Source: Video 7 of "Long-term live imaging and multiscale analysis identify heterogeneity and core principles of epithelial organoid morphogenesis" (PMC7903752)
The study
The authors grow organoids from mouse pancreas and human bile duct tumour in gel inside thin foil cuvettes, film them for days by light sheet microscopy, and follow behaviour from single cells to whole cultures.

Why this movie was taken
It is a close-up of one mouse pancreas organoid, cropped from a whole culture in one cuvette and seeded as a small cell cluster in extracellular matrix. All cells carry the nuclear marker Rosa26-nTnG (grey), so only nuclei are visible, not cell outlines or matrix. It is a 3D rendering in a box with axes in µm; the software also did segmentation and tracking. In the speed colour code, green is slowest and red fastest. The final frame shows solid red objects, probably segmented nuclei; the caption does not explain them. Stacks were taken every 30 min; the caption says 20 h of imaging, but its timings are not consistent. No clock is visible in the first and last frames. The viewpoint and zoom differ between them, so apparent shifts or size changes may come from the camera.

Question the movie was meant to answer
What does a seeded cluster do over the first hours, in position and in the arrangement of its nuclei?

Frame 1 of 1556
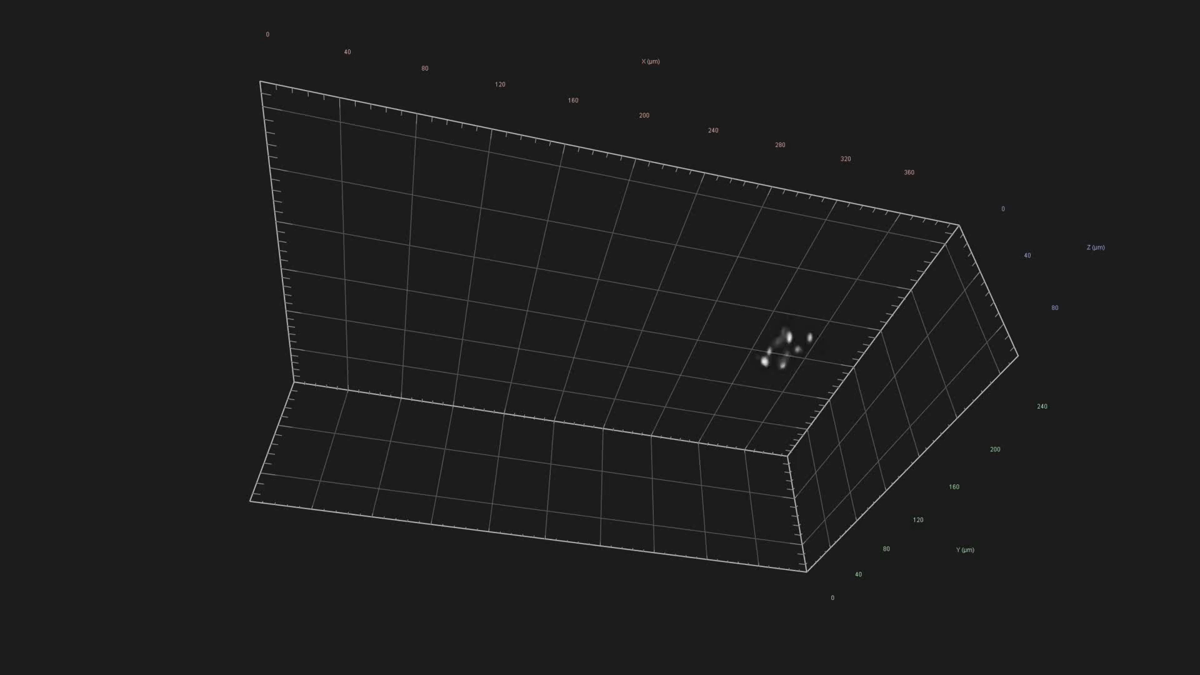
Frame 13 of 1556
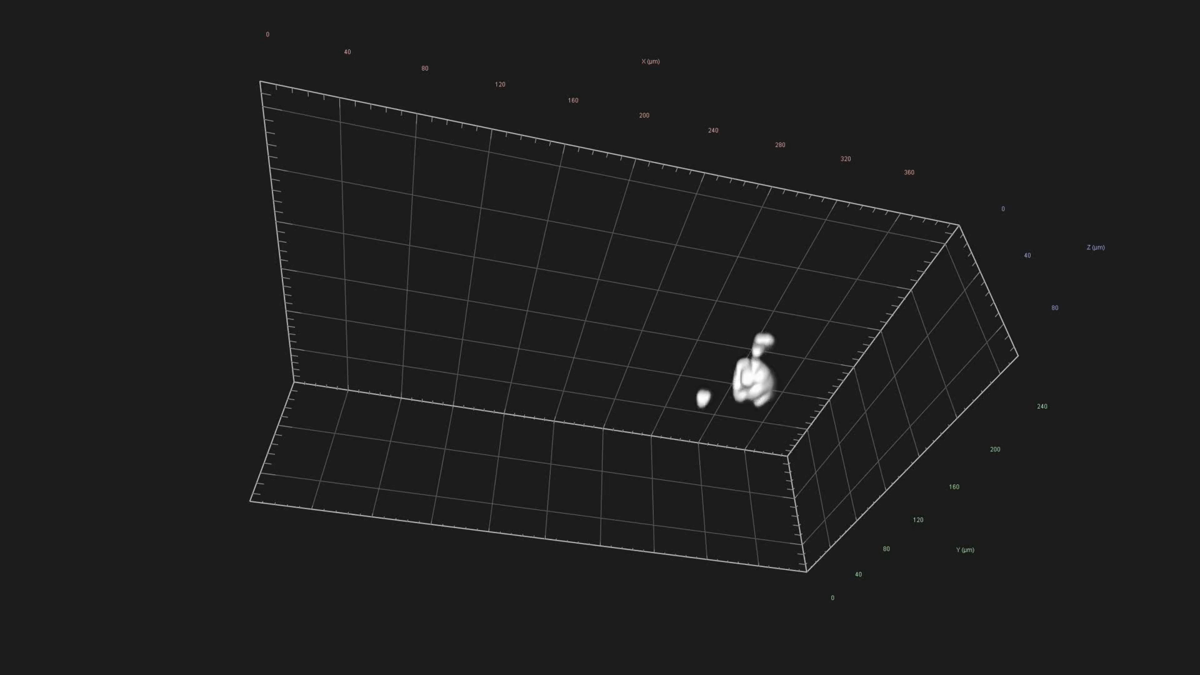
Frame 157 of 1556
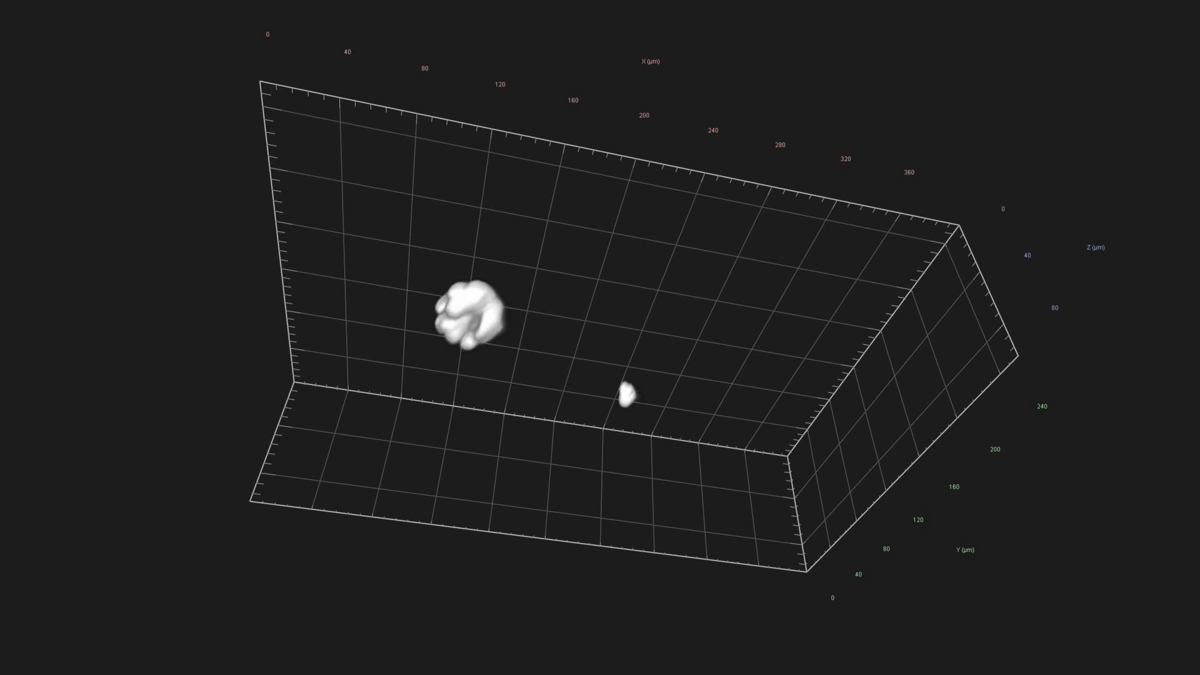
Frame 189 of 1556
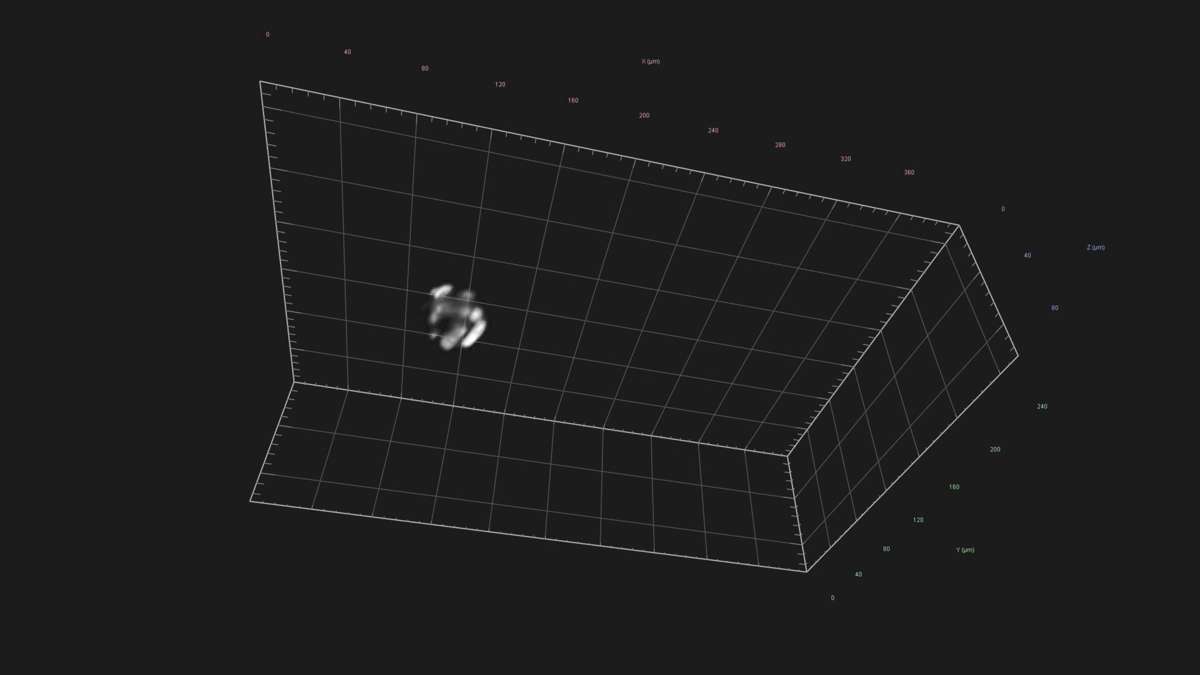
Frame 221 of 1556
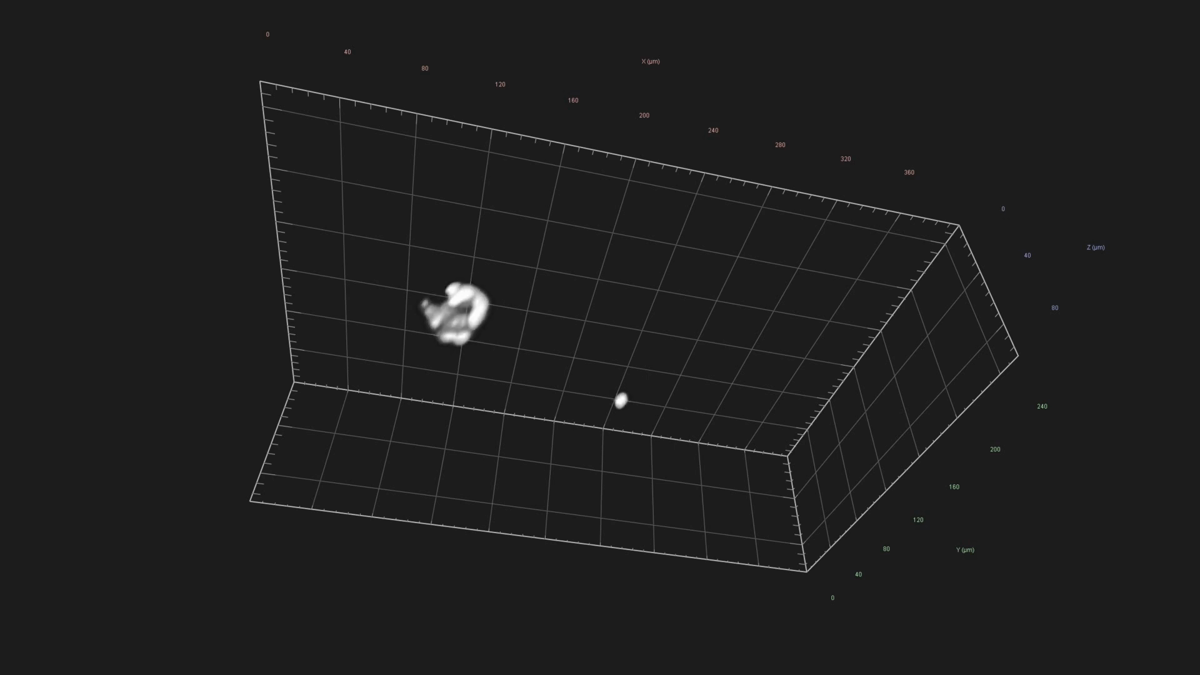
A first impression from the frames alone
Reversible switch from ball to chain to ball during a long collective run. The frames show a compact, lobed cluster draw out into a chain of about eight nuclei, travel roughly 200 µm in projection inside a fixed box, and round up again. The second and segmented passes replay the same stages, so they add viewpoints but are not independent repeats. Compaction in seeded epithelial clusters is usually treated as a step toward a sphere; here it is undone and then restored. By inference, the group passes through a temporary fluid, front-polarised state in which junctions hold but neighbours change. A sphere-forming pancreas seed would not be expected to cross many cell diameters of matrix before settling, and a culture scored only at the end would miss it.

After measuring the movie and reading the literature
Pancreas cell cluster stretches, sprints, then rounds up
One small clump of mouse pancreas cells went almost nowhere for about 12 hours, drew out into a file of nuclei that travelled about 200 µm in some 10 hours, then slipped back a little and rounded into a ball.

What could not be tested comes first. Only nuclei are labelled, so the proposed fluid, front-polarised state with intact junctions and changing neighbours is untested, as is contraction. There is one cluster and no independent repeat.

A seeded pancreas clump is expected to tighten, round up and hollow out where it lies. This one did something else first. With the camera fixed it lengthens to about 90 µm (aspect ratio up to 4.8), crosses over 200 µm and becomes a ball of about 50 µm. One nucleus moves out, a second joins, and the group files behind.

The decisive check came from Video 1, whose pancreas panel contains very probably the same cluster, recognised by its two lone nuclei, chain, path and size. Its clock separates two phases. From 4 to 16 h the cluster jiggles but gains only 13 µm. From 16 to 26 h it covers about 210 µm, fastest at 22-24 h: 32-38 µm/h after drift subtraction at all eight settings, 40 µm/h uncorrected. It is then longest. Afterwards it slips backward and is round by about 31-34 h. The slip is visible in both movies, but its size depends on threshold, could not be measured at four of eight settings, and in the other four the rear slips too. I had first written that the rear stays put; that does not hold.

Gel flow is the obvious alternative. Over the run 34 other objects shifted by a median of 4 µm and the nearest six by at most 21 µm. Bulk drift is excluded; a local crack or channel guiding the cells is not. Nuclear signal is nearly unchanged from ball to chain to ball, so these are mostly the same cells, with one nucleus left behind. The start is not a clean ball: at 1-4 h the seed is lobed and elongated.

The event is rare here, one of 49 small tracks, with a tracker that fragments; the other hits checked by eye were merging or growing organoids.

The source reports the run and the later sphere, as 10 µm/h on average and 23 at most. Its figures show one other migrating cluster, from bile duct tumour, and no chain, late start or slip. Nearest in print, about a tenth of chicken gut organoids migrate in Matrigel, movers often elongated and static ones spherical. What is new is the timed cycle in one mouse pancreas cluster. The next step is speed against elongation for every cluster in the raw stacks, with matrix beads.

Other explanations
1. Bulk gel flow, settling or stage drift (about 5%): against, 34 other objects moved a median of 4 µm, nearest six at most 21 µm; but no matrix beads. A local crack or channel that guides the cells is not excluded (perhaps 20%, compatible with migration).
2. Camera or rendering effect (<1%): box fixed, same path in flat projection.
3. Different cells in chain and ball (3%): signal and area conserved, object followed every 30 min; single nuclei are contacted or lost.
4. Flat sheet seen edge-on (5%): narrow from several viewpoints.
5. Steering by neighbouring organoids or strained matrix (about 30%, not exclusive): run ends near them in projection; depth unresolved, and it then backs away.

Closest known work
Nearest, PMC6514079 (opened, passages): chicken embryo intestinal organoids in Matrigel; about 10% migrate, 10-20 µm/h, 144-458 µm in 24 h, independent of lumen; movers often elongated and reshape fast, static ones spherical; ROCK inhibitor did not completely abolish migration. Same: rare long runs, elongation tied to motion. Left as new: mouse pancreas, a timed round-to-chain-to-round cycle in one followed cluster, late onset, backward slip.
PMC12714399 (opened, passages): HGF switches MDCK cysts from rotation to invasion, needing P-cadherin. Differs: induced, collagen, no long run; the authors could not follow individual cysts before and after HGF.
PMC5382290 (abstract only): running and rotating modes of fly border cells.
PMC9445099 (abstract only): branching pancreatic cancer organoids.
PMC7903752: source, opened.

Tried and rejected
Reverse and segmented passes as repeats: same stacks. Timing from file frames: duplicate pattern irregular, so Video 1 clock used. Automated search for other runners: hits were merging or growing organoids. 'Rear stays while front recoils': dropped after the threshold test. Neighbour exchange and nuclear counts: not attempted, nuclei touch and identities cannot be held at 30 min.

